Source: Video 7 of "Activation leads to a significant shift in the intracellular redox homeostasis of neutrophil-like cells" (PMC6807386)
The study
The authors express the redox sensor roGFP2 in the cytoplasm of the human myeloid cell line PLB-985, differentiate the cells into neutrophil-like cells, expose them to PMA or bacteria, and follow the sensor and the formation of extracellular traps.

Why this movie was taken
It is one of eight single-cell movies (Videos 2-9) from a live confocal recording; this one follows "Cell 6". Cells were mixed with antibody-opsonised E. coli expressing mCherry, about 100 bacteria per cell. roGFP2 is excited at 405 and 488 nm; a higher 405/488 ratio means a more oxidised sensor. The opening card shows the field in green with eight numbered, outlined cells (cell 6 in yellow) and a plot of its ratio over time. The closing card shows false-colour ratio images at 0 and 29.94 min side by side (scale: blue low, 0.1; red high, 1.0). The layout in between was not checked. Printed time 0-29.94 min; scale bar 5 µm.

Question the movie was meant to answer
Does the cytoplasmic redox state of this individual cell change while it is with bacteria, and if so, when and how fast?

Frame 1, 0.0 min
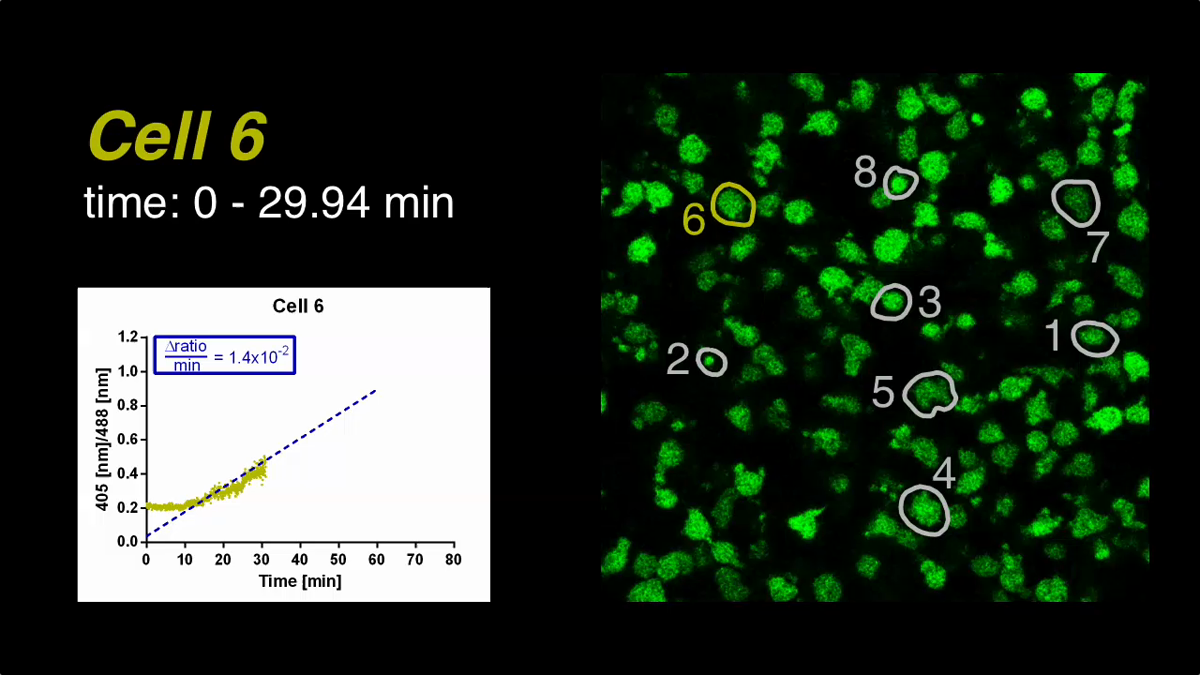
Cell 6 is a neutrophil-like PLB-985 cell meeting antibody-coated E. coli, and it starts with a reduced cytoplasm: its plotted roGFP2 ratio sits near 0.2, low on the scale. In neutrophils, Fc receptors bind the antibody, drive engulfment and trigger assembly of the NADPH oxidase NOX2, which passes electrons from cytosolic NADPH to oxygen inside the phagosome. The superoxide becomes hydrogen peroxide, which myeloperoxidase can convert to hypochlorous acid. Oxidants that leak back must overcome the cell's glutathione and thioredoxin defences, which themselves depend on NADPH. roGFP2 reports that balance through a reversible disulphide. The unfused sensor responds slowly to glutathione and hydrogen peroxide, whereas hypochlorous acid can oxidise it directly, as shown inside bacteria engulfed by these same cells [PMC5839695].

The numbered cells lie among many sensor-expressing neighbours; their varied brightness mostly reflects sensor amount, not redox state, and bacteria are not shown here. The card's plot already gives the whole recording: cell 6 holds steady for about 10 min, climbs to roughly 0.3 by 18 min, pauses there for some 6 min, then climbs again to about 0.43 by 30 min. The marked 0.014 per min is one line through all of this, so it hides the pause. The lag could be time to contact or engulf bacteria, or antioxidant buffering; the images must show which is plausible. The line beyond 30 min is extrapolation.

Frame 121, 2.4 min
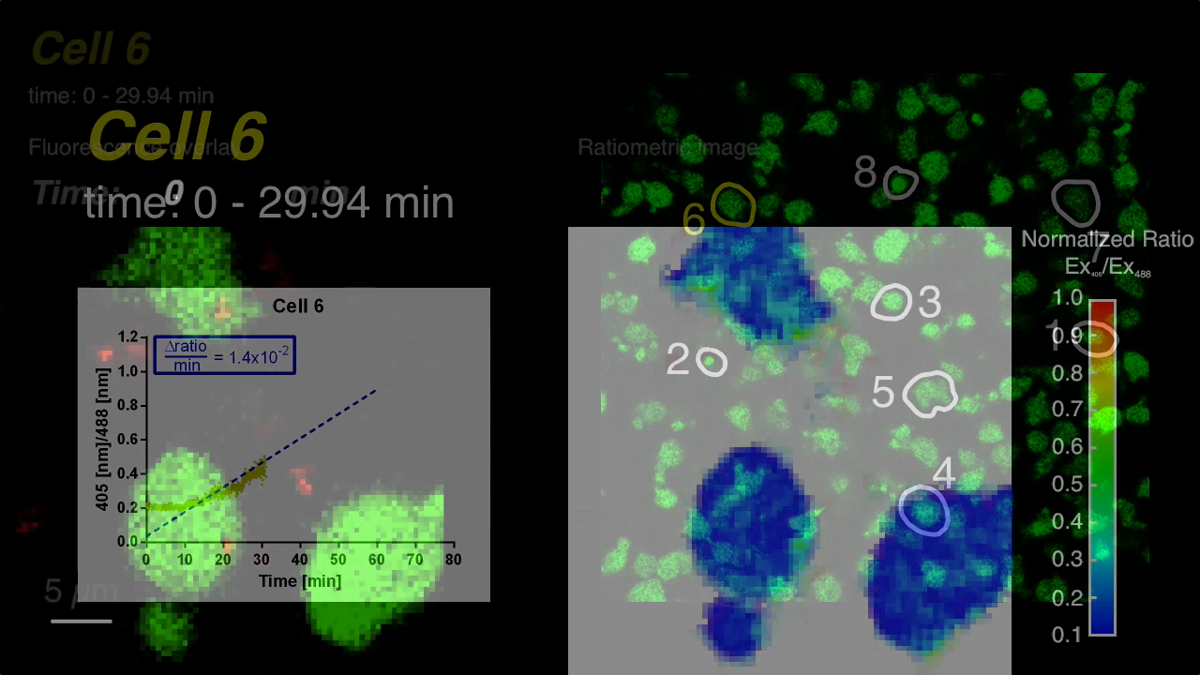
The biological clock has not advanced: the printed time still reads 0 as the opening card dissolves into the recording, so this is the starting state rather than a 2.4-min response. The cytoplasm is uniformly reduced in the rounded cell nearest the middle, probably cell 6, and in its neighbours: their roGFP2 ratios sit around 0.1-0.2. Glutathione and thioredoxin systems are presumably keeping the sensor's disulphide open. Some paler specks in the ratio map come from the fading card, but the one at this cell's flank lies exactly on mCherry signal. Free bacteria carry no roGFP2 yet also read very high, so the speck most simply reports the bacterium, not local oxidation.

mCherry-labelled E. coli are now visible. A few lie free between cells, one overlaps the upper neighbour, and one small signal lies at the margin of the probable cell 6. If that is true contact, waiting for a first bacterium would not fully explain the 10-min lag; engulfment, NOX2 assembly or antioxidant buffering would become likelier. This single blended view cannot distinguish attachment from uptake or overlap.

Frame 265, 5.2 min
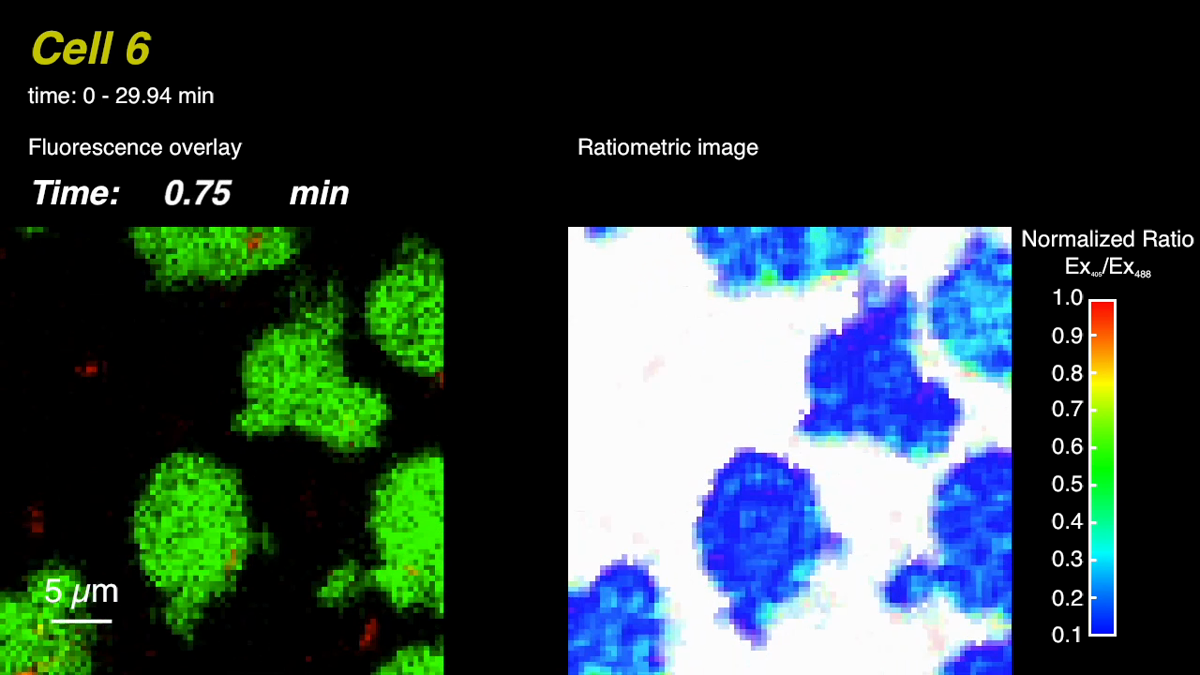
Cell 6, now confirmed by its outline as the rounded central cell, already has a bacterium associated with it, but its cytoplasm remains reduced. By the printed 0.75 min, the mCherry signal is still at the same flank while free bacteria have shifted, which favours attachment or early uptake over chance overlap, though one optical plane cannot show whether it is enclosed. The cell has also extended small processes, one beside the bacterium and one at its lower end, where the small separate profile had been. Actin-driven probing or phagocytic-cup formation is plausible.

The sensor stays around 0.15 throughout the rest of the cell, so contact alone has not oxidised the cytoplasm; NOX2 may not yet be active, or glutathione and thioredoxin may be absorbing its products. The paler speck at the flank stays with the bacterium at about 0.25-0.3, which fits the bacterium's own high apparent ratio and gives no evidence of an oxidant leak.

Irregular neighbours have appeared nearby, probably by crawling or settling into focus; some have slightly higher ratios, suggesting cell-to-cell differences.

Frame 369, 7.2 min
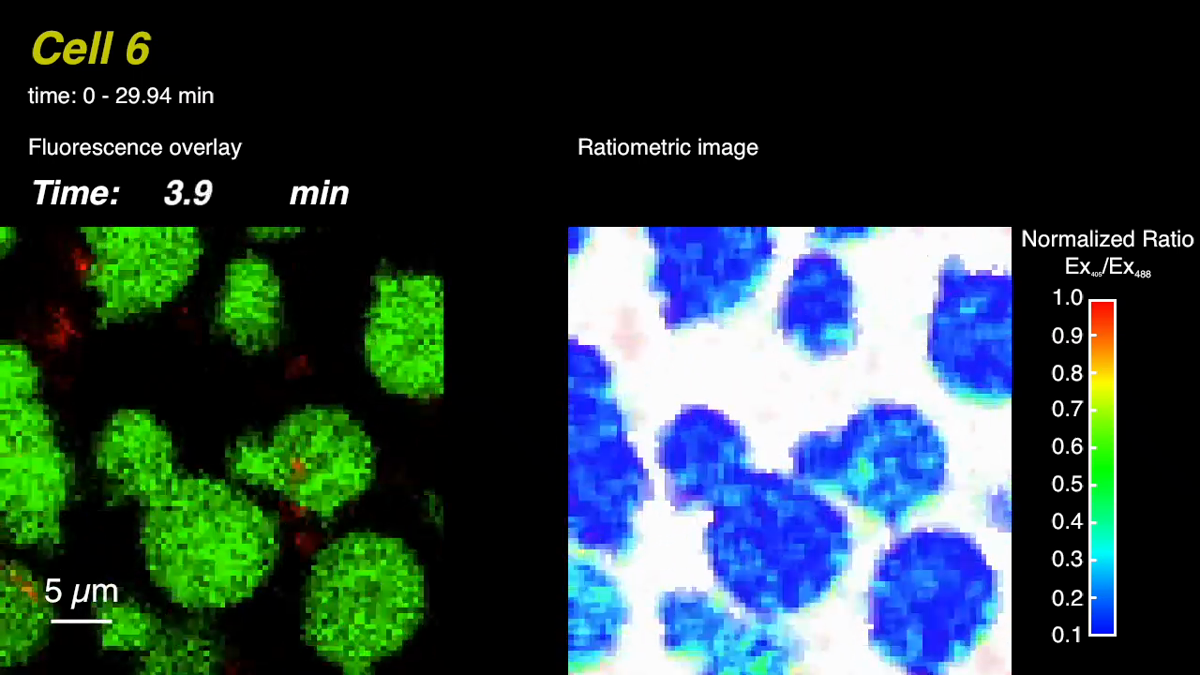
Cell 6 is searching actively but remains reduced, so motility is running well ahead of any cytoplasmic oxidation. By the printed 3.9 min, it has put out and withdrawn short processes, then gained a large rounded lobe at its upper left. That side was already spreading at 2.82 min, which suggests an actin-driven pseudopod, though a touching neighbour is possible. Body and lobe both read about 0.1-0.2.

Its bacterial contact looks less secure than I suggested: the flank mCherry signal is gone by 1.29 min, so the bacterium detached or left the optical plane. Later bacteria pass close by without a clear signal settling inside cell 6, so waiting for stable capture again becomes a plausible part of the lag.

The upper-right neighbour is a useful comparison. mCherry stays within its changing profile from 2.28 min, favouring attachment or uptake, yet its ratio is only slightly higher, around 0.2-0.3. Early NOX2 activity could explain that, but so could baseline variation or its weaker sensor signal.

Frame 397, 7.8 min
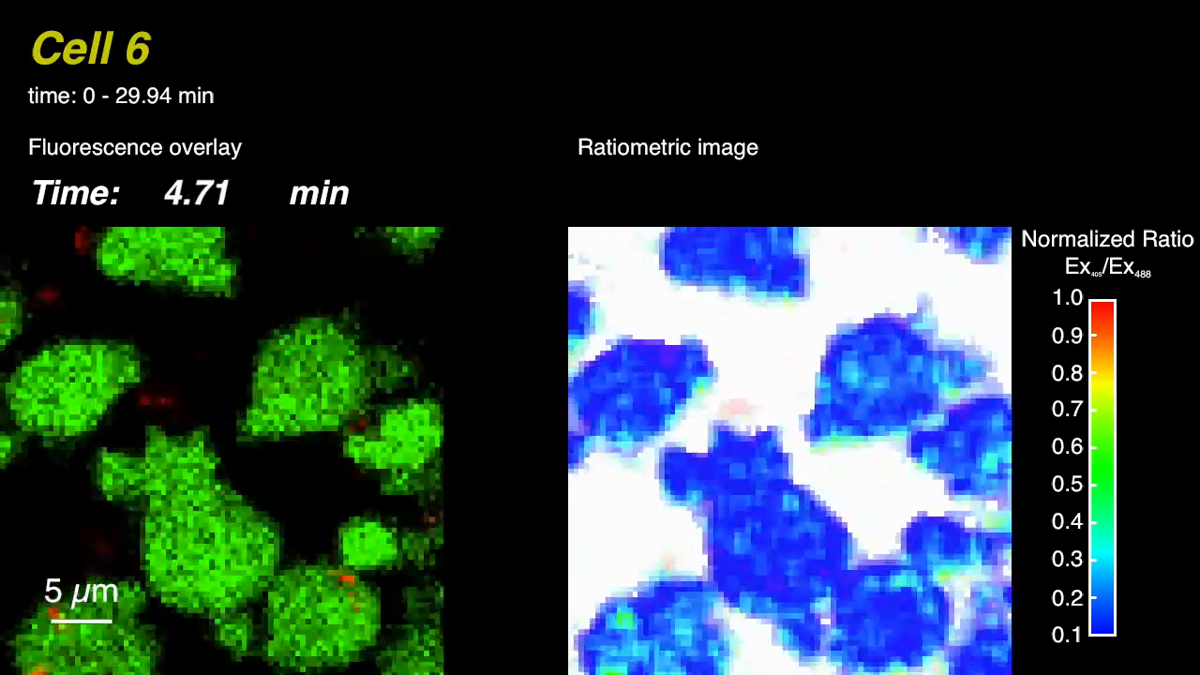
Cell 6 is turning its lobe into a broad, branched front while its cytoplasm stays reduced. Between the printed 3.9 and 4.71 min, the narrow neck thickens until lobe and body share continuous cytoplasm, and the lobe then spreads into separate upward and sideways projections. This strongly favours a pseudopod over the touching neighbour I had allowed for. Branched actin assembly probably drives it, with cortical contraction pushing cytoplasm forward. Bacteria pass just beyond this front, but none clearly attaches, so directed pursuit is unproven.

Body and projections still read about 0.1-0.2, so this vigorous remodelling is not accompanied by measurable cytoplasmic oxidation. That fits a lag spent partly on finding and capturing bacteria, although weak NOX2 output could still be buffered.

The upper-right neighbour is now weaker evidence for uptake: its mCherry signal fades by 4.44 min as it reshapes and shifts, through detachment or movement out of the plane, and its ratio does not rise further.

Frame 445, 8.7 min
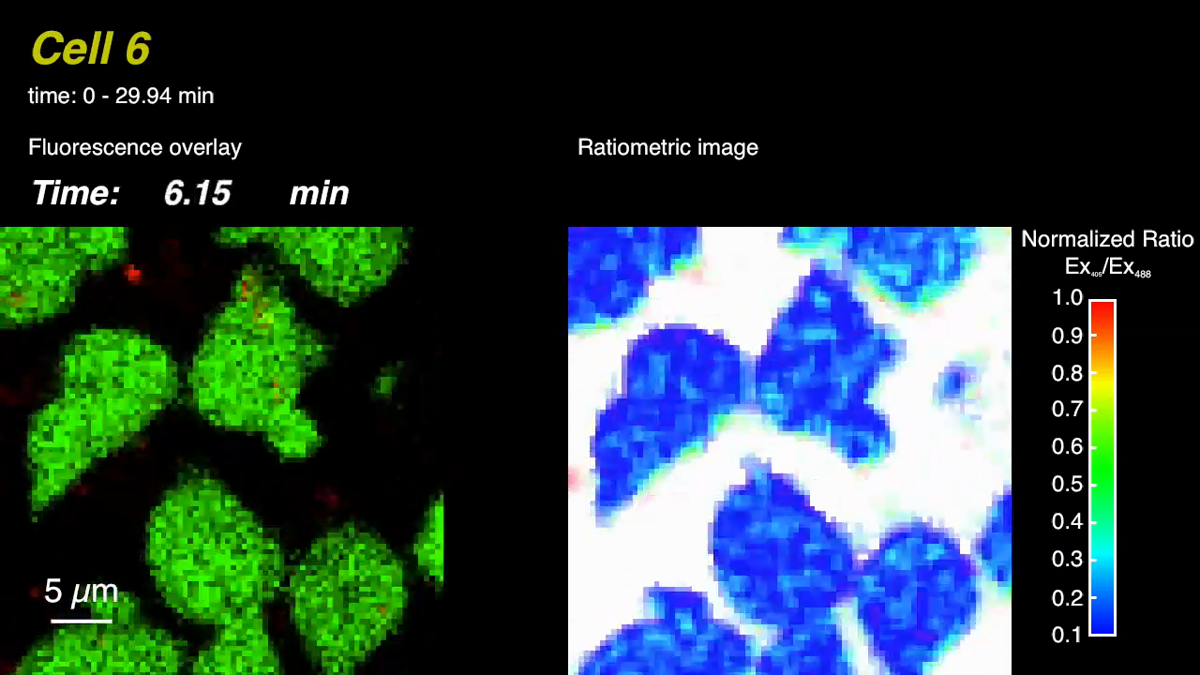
Cell 6 pulls most of its broad front back, so the pseudopod was a probing protrusion that did not lead to capture or lasting advance. Between the printed 4.71 and 5.43 min, the branches narrow into a taper; two short projections reappear by 5.7 min and collapse to a small nub by 6.15 min. This cycle of tens of seconds fits actin assembly alternating with disassembly and cortical contraction, although tilting in the optical plane could contribute. E. coli come close to the front at 4.98-5.16 and 5.7 min, but none clearly stays with it.

The cytoplasm remains near 0.1-0.2, so capture delay is still a plausible part of the lag, and unseen bacteria or buffered NOX2 output remain possible.

The neighbours shift so much between frames that I can no longer follow the upper-right cell securely, which weakens my earlier comparison. An upper neighbour now overlaps several mCherry spots yet stays reduced, so bacterial association, if real, need not cause prompt oxidation.

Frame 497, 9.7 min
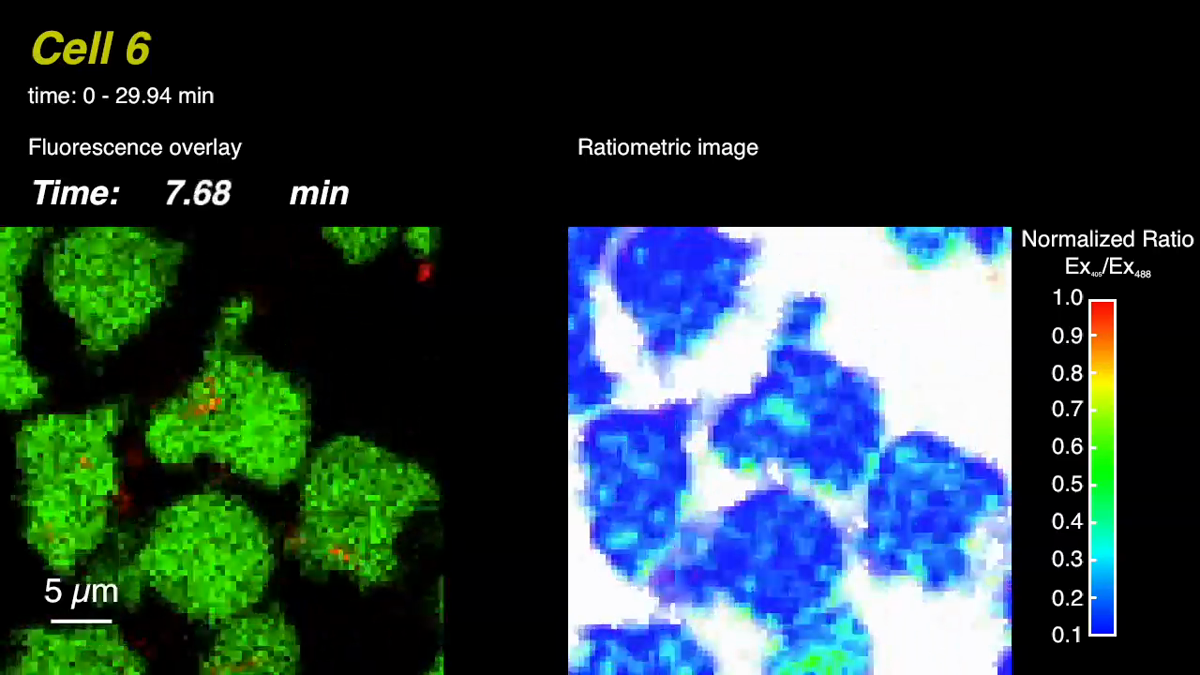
Cell 6 draws in its last upper process and rounds up, still reduced at about 0.1-0.2. An mCherry cluster reaches the gap between it and the left neighbour by the printed 7.23 min, but stays outside its main body. By 7.68 min a faint sensor-containing sheet lies in this gap, perhaps a thin lamella from either cell. Capture delay therefore remains a plausible part of the lag.

The upper neighbour now gives stronger evidence of bacterial attachment or uptake: mCherry stays on its left side from 6.42 to 7.68 min as the cell reshapes and moves. Its ratio is slightly higher near that signal at the end, but a bacterium displacing cytosolic sensor could distort the ratio. The left neighbour briefly puts processes around the extracellular cluster, suggesting an engulfment attempt.

Below cell 6, another neighbour reads about 0.3-0.5 while cell 6 does not, so oxidation appears to be set cell by cell rather than shared through the medium.

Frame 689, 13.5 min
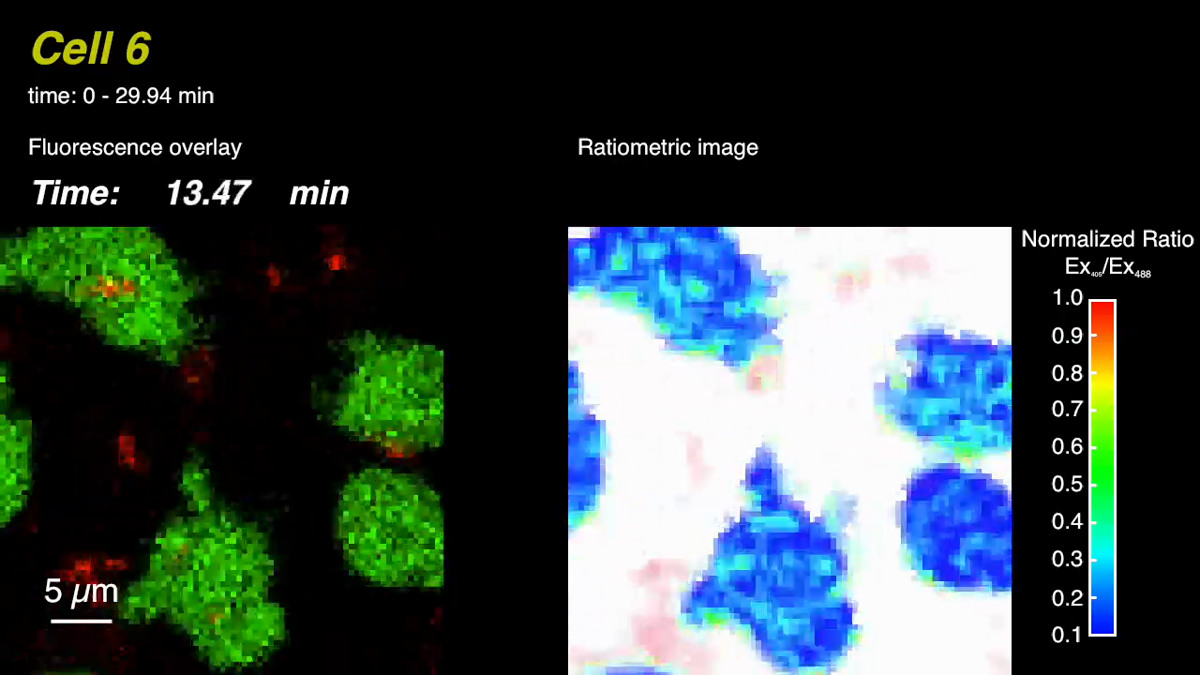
Cell 6 reaches a group of bacteria here, and its cytoplasm begins to oxidise within about the same minute. From the printed 7.8 min it pushes a broad lobe toward its left neighbour; by 8.3-8.9 min this lobe lies against an extracellular mCherry cluster, and a small spot appears at its base before it is drawn back by 9.2. Small mCherry spots then lie within the profile at its left and lower margins from about 9.8-10.5 min, and a few remain at 13.47. Binding or uptake is likely, although bacteria above or below the cell could look similar. The cell stays motile, forming two upper lobes by 12.6 min and then a thin upper process, probably by actin assembly.

Averaged over the cell, the roGFP2 ratio leaves its flat 0.15 baseline at about 8-8.5 min, reaches 0.19-0.2 by 11 min and 0.2-0.21 by 13.47. Cytoplasm away from bacteria rises almost equally, and the most reduced neighbours remain near 0.15, so this is neither pixel noise nor bacterial signal. NOX2 activated at contact or in new phagosomes, slowly outpacing antioxidant buffering, would fit. The timing makes bacterial capture a plausible end to the lag without proving cause. The upper neighbour also contains mCherry yet remains only mildly oxidised.

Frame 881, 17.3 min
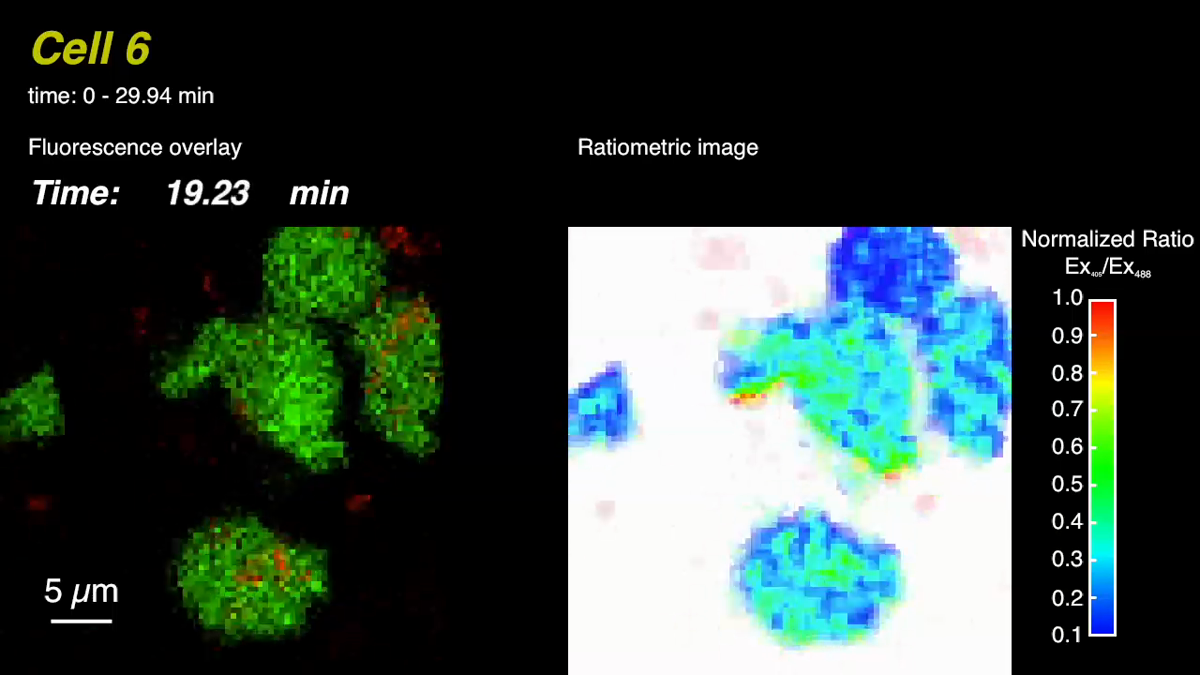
Cell 6 now oxidises clearly throughout its cytoplasm and then holds a new level, while bacteria accumulate in it. Its mean roGFP2 ratio climbs at roughly 0.03 per min from about 0.21 at the printed 14 min to 0.3 at 16.5, then stops rising and sits near 0.27-0.31 to 19.23. It curls a process toward the left neighbour at 14.46 min, touches both side neighbours at 15.45, then becomes the compact lower cell. mCherry stays within its changing profile from about 15.3 min, grows sharply at 16 and gathers near its middle by 19.23, so uptake is now more likely than chance overlap, though one plane cannot prove it.

The ratio had already reached about 0.25 before the largest gain in mCherry, so that gain did not start the rise. Values beside bacteria run about 0.1 higher, but free bacteria read near the top of the scale without any sensor, so this halo is not evidence of a local source. Cytoplasm away from them rises too. Probably oxidants from NOX2-active phagosomes spread through the cytosol until NADPH-dependent reduction matches them, giving the plateau.

The round right-hand neighbour, with few bacterial spots, stays at 0.1-0.2 even while pressed against cell 6 and as it migrates past it, supporting cell-by-cell control. An oxidised upper cell reaches about 0.4; its extreme edge values probably reflect movement, bacteria or weak signal.

